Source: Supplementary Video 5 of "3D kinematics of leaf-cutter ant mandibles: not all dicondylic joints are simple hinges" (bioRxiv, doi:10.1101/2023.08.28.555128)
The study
The authors film mandible motion in live Atta vollenweideri workers (about 20 to 24 mg), reconstruct it in 3D, and test whether the mandible joint behaves as a simple hinge, with rotation about a single fixed axis.

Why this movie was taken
It is an illustrative example from the motion-capture recordings. It appears to be a single view from a synchronised four-camera rig; which camera is not stated. A live, untreated worker is held with its head clamped in a 3D printed mount, and its mandibles are free to move. White spots are dabs of correction fluid: the paper describes three tracking markers per mandible, on the second tooth, on the last (most proximal) tooth, and near the mid-point of the mandible opposite the toothed margin. Not every marker need be visible in this view. The image is greyscale, with no fluorescence. Recordings were made at 60 frames per second; the frame interval of this clip is not stated. No clock or scale bar; a mandible is about 1.8 mm long.

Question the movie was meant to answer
How do the mandibles move relative to the head and to each other during this sequence?

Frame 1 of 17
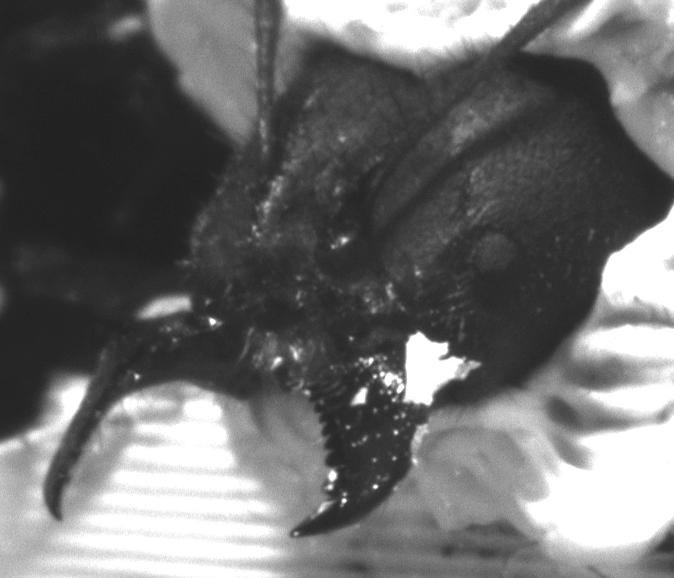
Leaf-cutter workers cut plant tissue with paired mandibles, each a stiff cuticular blade jointed to the head capsule. In ants generally, a large closer muscle fills much of the capsule and pulls the blade inward through a tendon-like apodeme, while a much smaller opener, in Atta only about 5% of the closer's volume (PMC9929505), swings it outward. The closer's bulk is the usual explanation for the broad rear lobes of the head, one of which is seen here behind the eye. A two-condyle insect mandible is classically treated as a hinge, so the experiment asks whether each blade really turns about one fixed axis or whether the axis shifts or the blade also rolls as it opens.

The worker now holds both mandibles apart, with a wide empty gap between their tips. The mandible on the side of the visible eye presents its broad face, its row of teeth facing the midline and its long apical tooth pointing inward. The opposite mandible arcs well out from the head and appears as a slender, curved blade, probably because it is seen nearly edge-on. That difference in view means their opening angles cannot be compared directly. The sharp white patches on the basal half of the eye-side blade are probably tracking markers; small bright points on its teeth could be marker or glossy cuticle. The blurred pale patch behind the opposite blade's base lies out of focus and may be background. One frame cannot show whether the muscles are moving the blades or holding them.

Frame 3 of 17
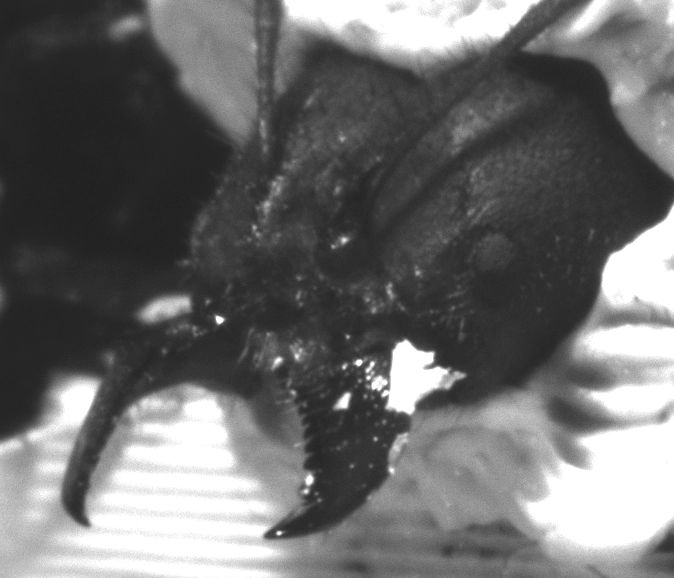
Both mandibles are now closing together, so the closer muscles are probably shortening and drawing each blade inward through its apodeme. The tips approach each other by similar steps in each frame while the eye and head capsule stay still, so the motion belongs to the joints. The gap between the tips has narrowed by nearly a quarter. The near-equal travel suggests coordinated drive to the two sides, although the two blades are seen from different angles. Relaxation of the openers with elastic recoil could also contribute.

On the mandible beside the visible eye, the apical tooth sweeps farther than the basal patch, as expected of a stiff blade rotating about a proximal joint. One projection cannot tell a fixed axis from one that shifts or rolls. The basal patch and the smaller one beside it travel with this blade, supporting their identity as markers. The pale patch at the opposite mandible's base stays still while that blade begins to uncover more of it, so it lies behind the blade.

At the same time a dark, blurred structure swells out between the mandible bases, behind the eye-side blade's basal teeth. It is probably the mouthparts (the maxillae and labium) being pushed forward as the mandibles close, although a shadow cast by the moving blade could look similar.

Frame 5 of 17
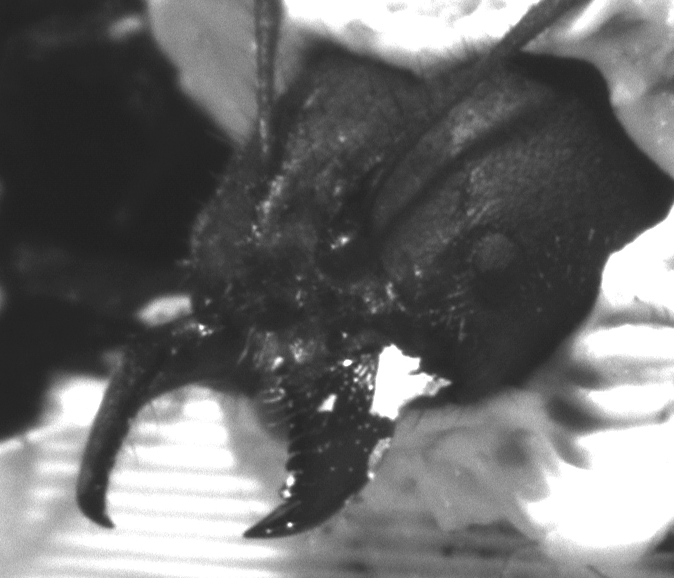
The worker keeps closing both mandibles, probably with the closer muscles still shortening on both sides, but already a little more slowly: the tips close about a seventh less distance than in the previous two frames. Their gap loses another quarter, while the head and antennal bases stay put. The eye-side tip eases off more than its partner. Nothing lies between the tips, so the closers need overcome only the inertia and passive resistance of the blades and joints, with no cutting load. The dark, blurred structure between the mandible bases, probably the mouthparts, stays out behind the eye-side blade's basal teeth and begins to draw back.

The mandible beside the visible eye now qualifies my earlier reading. Its basal patches travel roughly three-quarters as far as the apical tooth, and the blade turns only about 3° in this view, too little to account for its travel, so it appears to slide sideways more than pivot. Sliding of the whole joint is one possible cause, but a hinge axis oblique to the camera would look the same, because much of the swing would be in depth. The opposite blade turns more obviously, its tip outpacing its bend. This difference may come from viewing angle alone, so it does not show that the two joints work differently.

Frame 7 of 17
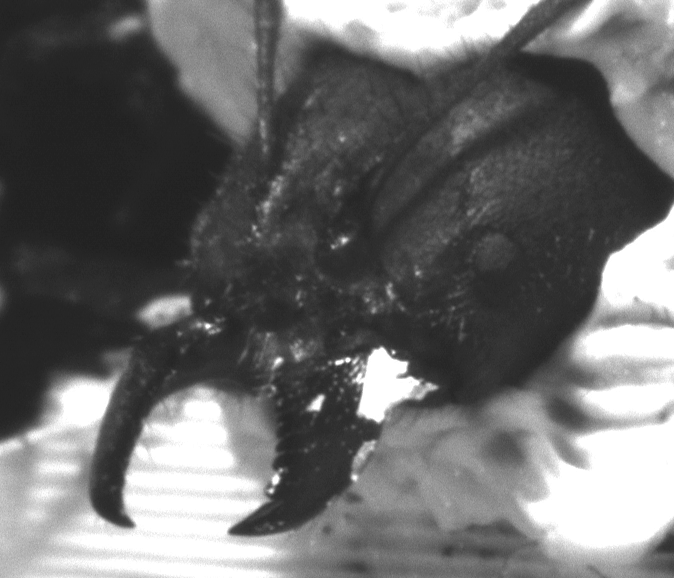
The worker is still closing both mandibles, but the closing is slowing well before the tips approach contact. The tip gap shrinks by a little over a quarter in two similar steps, yet the distance closed is about a fifth less than in the previous two frames. The opposite blade's tip now travels about 1.3 times as far as its partner's, because the eye-side tip has slowed more. Net closing torque may be falling as elastic recoil runs out or closer drive eases, or more of the swing may be in depth; the different views mean the unequal travel need not be a difference in joint angle.

The mandible beside the visible eye still shifts with little change in tilt, its basal patches moving nearly 80% as far as the apical tooth. The dark, blurred structure between the mandible bases shrinks back by the end of the interval, so the probable mouthparts appear to withdraw as the blades come together, while the toothed margin closes over the rest. Glints on the apical tooth brighten and then fade, marking them as glossy cuticle, whereas the bright spots near the second tooth persist and may include that tooth's marker. The changing glints fit a blade turning partly in depth, but cannot separate hinge rotation from roll.

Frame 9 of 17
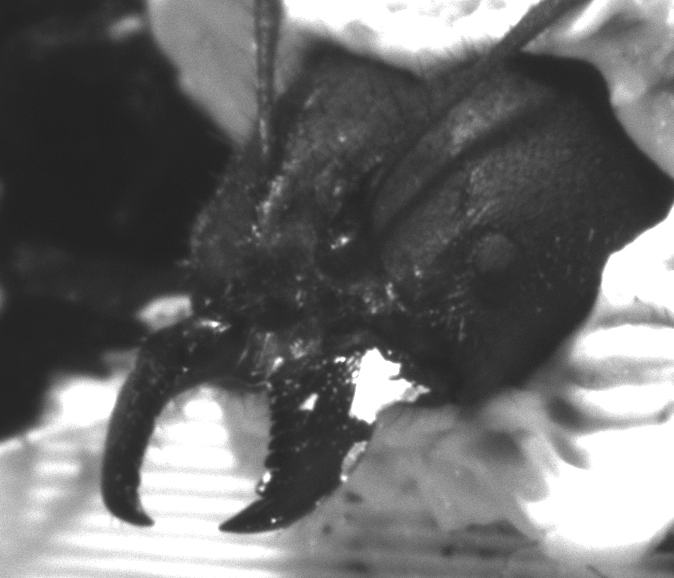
The worker keeps closing both mandibles, but the two sides no longer match: the opposite blade's tip now travels about twice as far as that of the blade beside the visible eye. The tip gap loses about 30%, with a smaller second step. Most of the further slowing is in the eye-side blade, while its partner nearly holds its pace.

The closers on the eye side may be delivering less net torque, through weaker activation, opener resistance or rising passive stiffness. The same blade could instead be swinging more in depth, so that a steady joint rotation looks slower in this view.

The eye-side blade's basal patches still move roughly 70% as far as its apical tooth, and its tilt changes by under 2°, so its whole outline slows together. That fits a rigid blade continuing the same motion, without telling a fixed oblique hinge from added roll. The tips remain apart and nothing lies between them, so contact cannot explain the slowing.

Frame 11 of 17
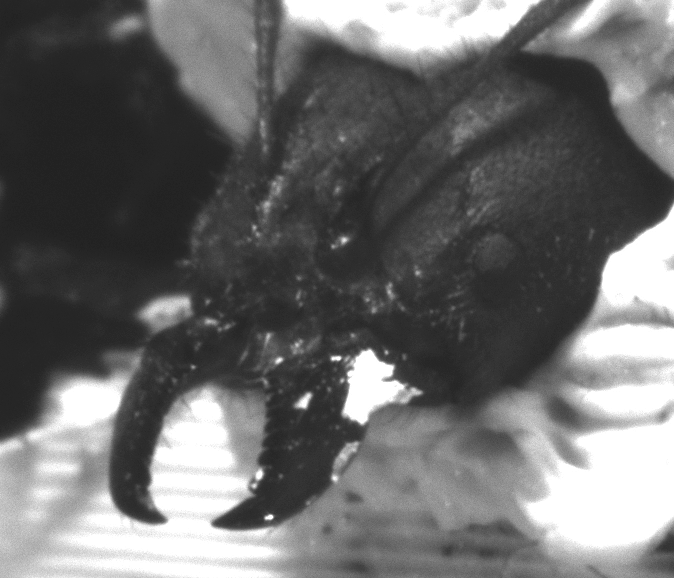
The worker is still closing both mandibles, and the opposite blade now slows as well. Its tip moves about twice as far as its partner's in the first step but only about 1.2 times as far in the second, while the eye-side tip keeps its slower pace. Net closing torque on the opposite side may be falling, through weaker closer drive or opener braking, or its swing may be turning into depth. The gap shrinks by nearly another third without contact, so tip collision cannot be slowing it.

On the eye-side blade, the patch halfway along the outer margin, probably the mid-point marker, moves about as far as the apical tooth, while the smaller patch on its face lags. Both tips also draw slightly toward the head. A rigid blade turning only in the image plane would not move this way; an oblique hinge or added roll could produce it. The fading glint at the opposite blade's base likewise suggests that its surface is turning.

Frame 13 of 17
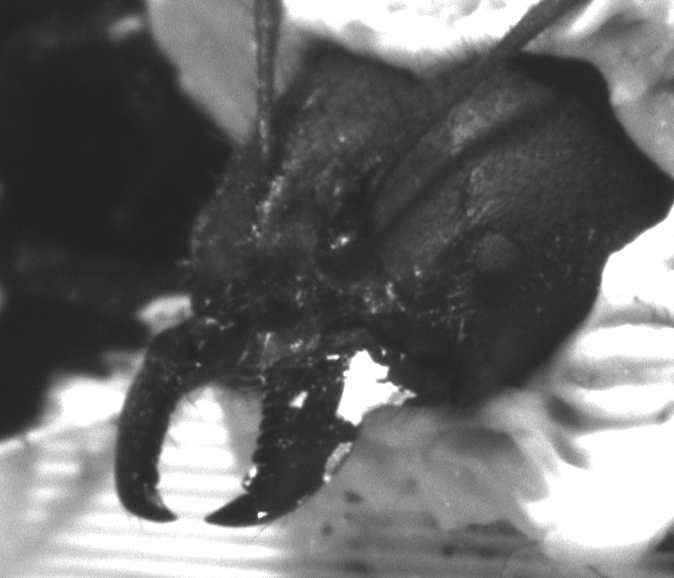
The worker is still closing both mandibles, and the tip gap shrinks by about a third in two nearly equal steps, although the distance closed is again smaller than before. The two sides now share the motion more evenly: the opposite tip travels about 1.5 times as far as its partner in the first step and only slightly farther in the second, as the eye-side blade picks up a little. The eye side has stopped losing speed while its partner continues to slow, so a progressive loss of closing torque on the eye side alone looks less likely. Small changes in closer drive on each side, or changing swing in depth, could produce this convergence. The tips have still not met, so contact cannot be matching their speeds.

On the eye-side blade, the probable mid-point marker and the second-tooth spots keep pace with the apical tooth, while the face patch moves only about two-thirds as far. The upper end of the large basal patch also moves less than its lower end, showing some rotation about a proximal region rather than pure sliding. A fixed oblique hinge could explain this, but added roll remains possible.

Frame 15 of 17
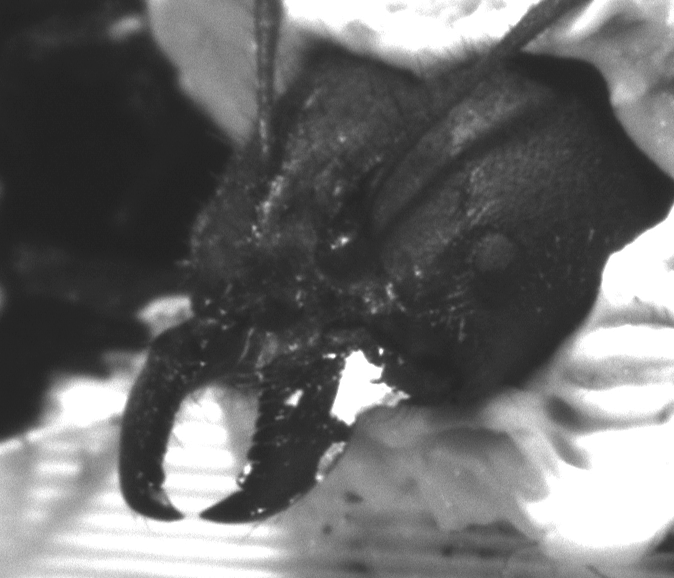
The worker keeps closing both mandibles, now at the slowest rate so far, with the two sides closely matched. The tip gap loses about two-fifths of its width, but the tips close only about three-quarters of the distance they covered in the previous two frames, and the second step is the smaller. The opposite blade has slowed most, so that its tip travels scarcely farther than its partner's. Both blades slow while the tips are still apart and meet no load, so closer drive may be easing on both sides, the openers may be braking, or stiffness may be rising; more swing in depth could also contribute.

Both tips also draw toward the head as they converge, the eye-side tip more clearly. The opposite blade's tip still outpaces its bend, as expected of a stiff lever turning about its base. On the eye-side blade, the second-tooth and probable mid-point markers keep pace with the apical tooth, while the face patch moves about 70% as far, and the glint near the tip shrinks. This again fits rotation partly in depth, about a fixed oblique hinge or with added roll.

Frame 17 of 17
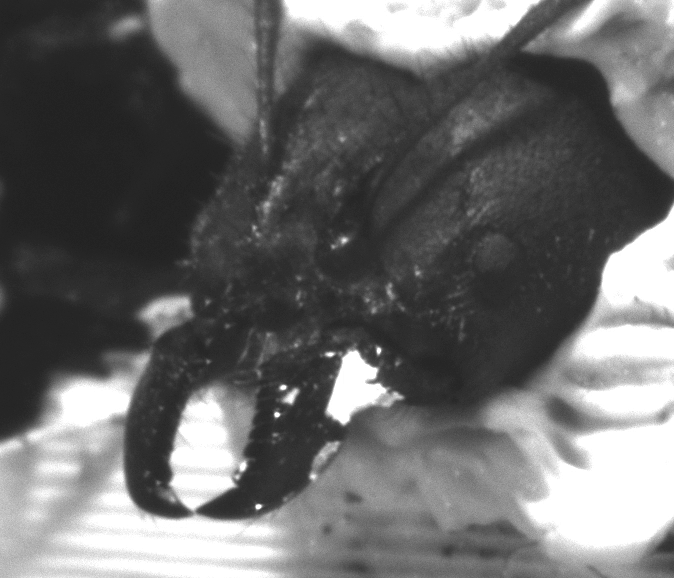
The worker brings its mandible tips together, or nearly so, by the last frame, and the closing picks up again just before they meet. The opposite blade supplies most of this: its tip moves almost twice as far in the first step as it had in the step before, then slows a little. A fresh pulse of closer drive on that side could explain the surge, as could a change in how much of the swing lies in depth. In this single view, apparent meeting may mean contact or one tip lying in front of the other. Any load from contact would be too recent to show. The toothed margins remain well apart, so the curved blades converge tip-first and the bite is not fully closed.

The opposite tip covers somewhat under twice its partner's distance, so the lag of the eye-side blade that seemed to have gone returns, through the partner's speeding up rather than its own slowing.

On the eye-side blade, the probable mid-point marker moves at least as far as the apical tooth, while new glints light up along the toothed margin near the face patch. Its surface is therefore turning relative to the light. This again rules out simple rotation in the image plane, but separating a fixed oblique hinge from added roll needs the 3D reconstruction.

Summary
A leaf-cutter mandible is a stiff cuticular blade jointed to the head; a large closer muscle pulls it inward and an opener only about 5% of the closer's volume (PMC9929505) swings it out. Frame intervals are unknown, so frame numbers must serve as times. This worker starts with both mandibles wide open (frame 1) and closes them together until the tips meet or overlap in this view (frame 17), while the head stays still and nothing lies between the tips. Early on, a dark structure between the mandible bases, probably the mouthparts, swells forward (frames 1 to 4) and then draws back (5 to 7).

Closing slowed almost throughout. The tip gap kept losing a similar fraction of itself, which hides this. Over successive four-frame intervals it closed by roughly 43, 28, 16 and 12% of its starting width. If frames are evenly spaced, the tips slowed more than threefold in projection before any contact, were slowest around frames 14 to 15, and sped up modestly in the last two steps. Falling closer drive, opener braking, rising passive stiffness or swing in depth could contribute. So could fading elastic recoil: in cockroaches, the passive forces that oppose opening dominate at wide gapes (PMC4641686). At the end the toothed margins remain apart.

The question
The movie answers this partly. Both mandibles move inward relative to a stationary head, and move together throughout (frames 1 to 17). In projection the opposite tip travels about 1.35 times as far as the eye-side tip. They start nearly matched (1 to 5), the opposite tip then leads, by up to twofold (7 to 9), they match again (13 to 15), and it leads once more at the end (15 to 17). Different viewing angles prevent reading this as unequal joint rotation. On the eye-side blade, the basal patch moves about 70% as far as the tip, while the probable mid-point marker matches it, and the whole blade turns only about 16° in the image. That is too little to carry its tip so far, so motion is not simple rotation in the image plane. One view cannot show whether each joint keeps a single fixed axis.

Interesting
1. The mandibles slow before their tips meet, and the opposite one then surges. This could be controlled braking that protects the teeth followed by renewed drive, or loss of recoil and passive stiffness. I am confident of the projected slowing, less of the small surge, and not of either cause. Joint angles from the four cameras, with recordings from closer and opener muscles, would test it.

2. The opposite blade looks about twice as broad by frame 17 as in frame 1, while the distance across the eye-side blade between its second-tooth spots and mid-point marker shrinks by about 15%. The blades probably turn different faces to the camera as they close, through an oblique hinge or added roll. I am confident of both changes, not of the cause. Fitting one fixed axis to the 3D markers and examining the residual rotation would separate these explanations.

3. The apical teeth meet in this view while the toothed margins stay apart. Contact here is uncertain: in a companion clip, apparently of the same worker from the same viewpoint, the apical teeth cross, and the order in which they overlap reverses, so the two blades can pass in different planes. Leaf-cutter mandibles are reported to touch and pitch elastically out of plane when they overlap (PMC12014232). The last frame may therefore be the start of crossing, which might help scissor-like cutting; that function is a guess. A second view at the moment of meeting, and marker residuals before and after overlap, would show whether contact pushes the blades off their axis.

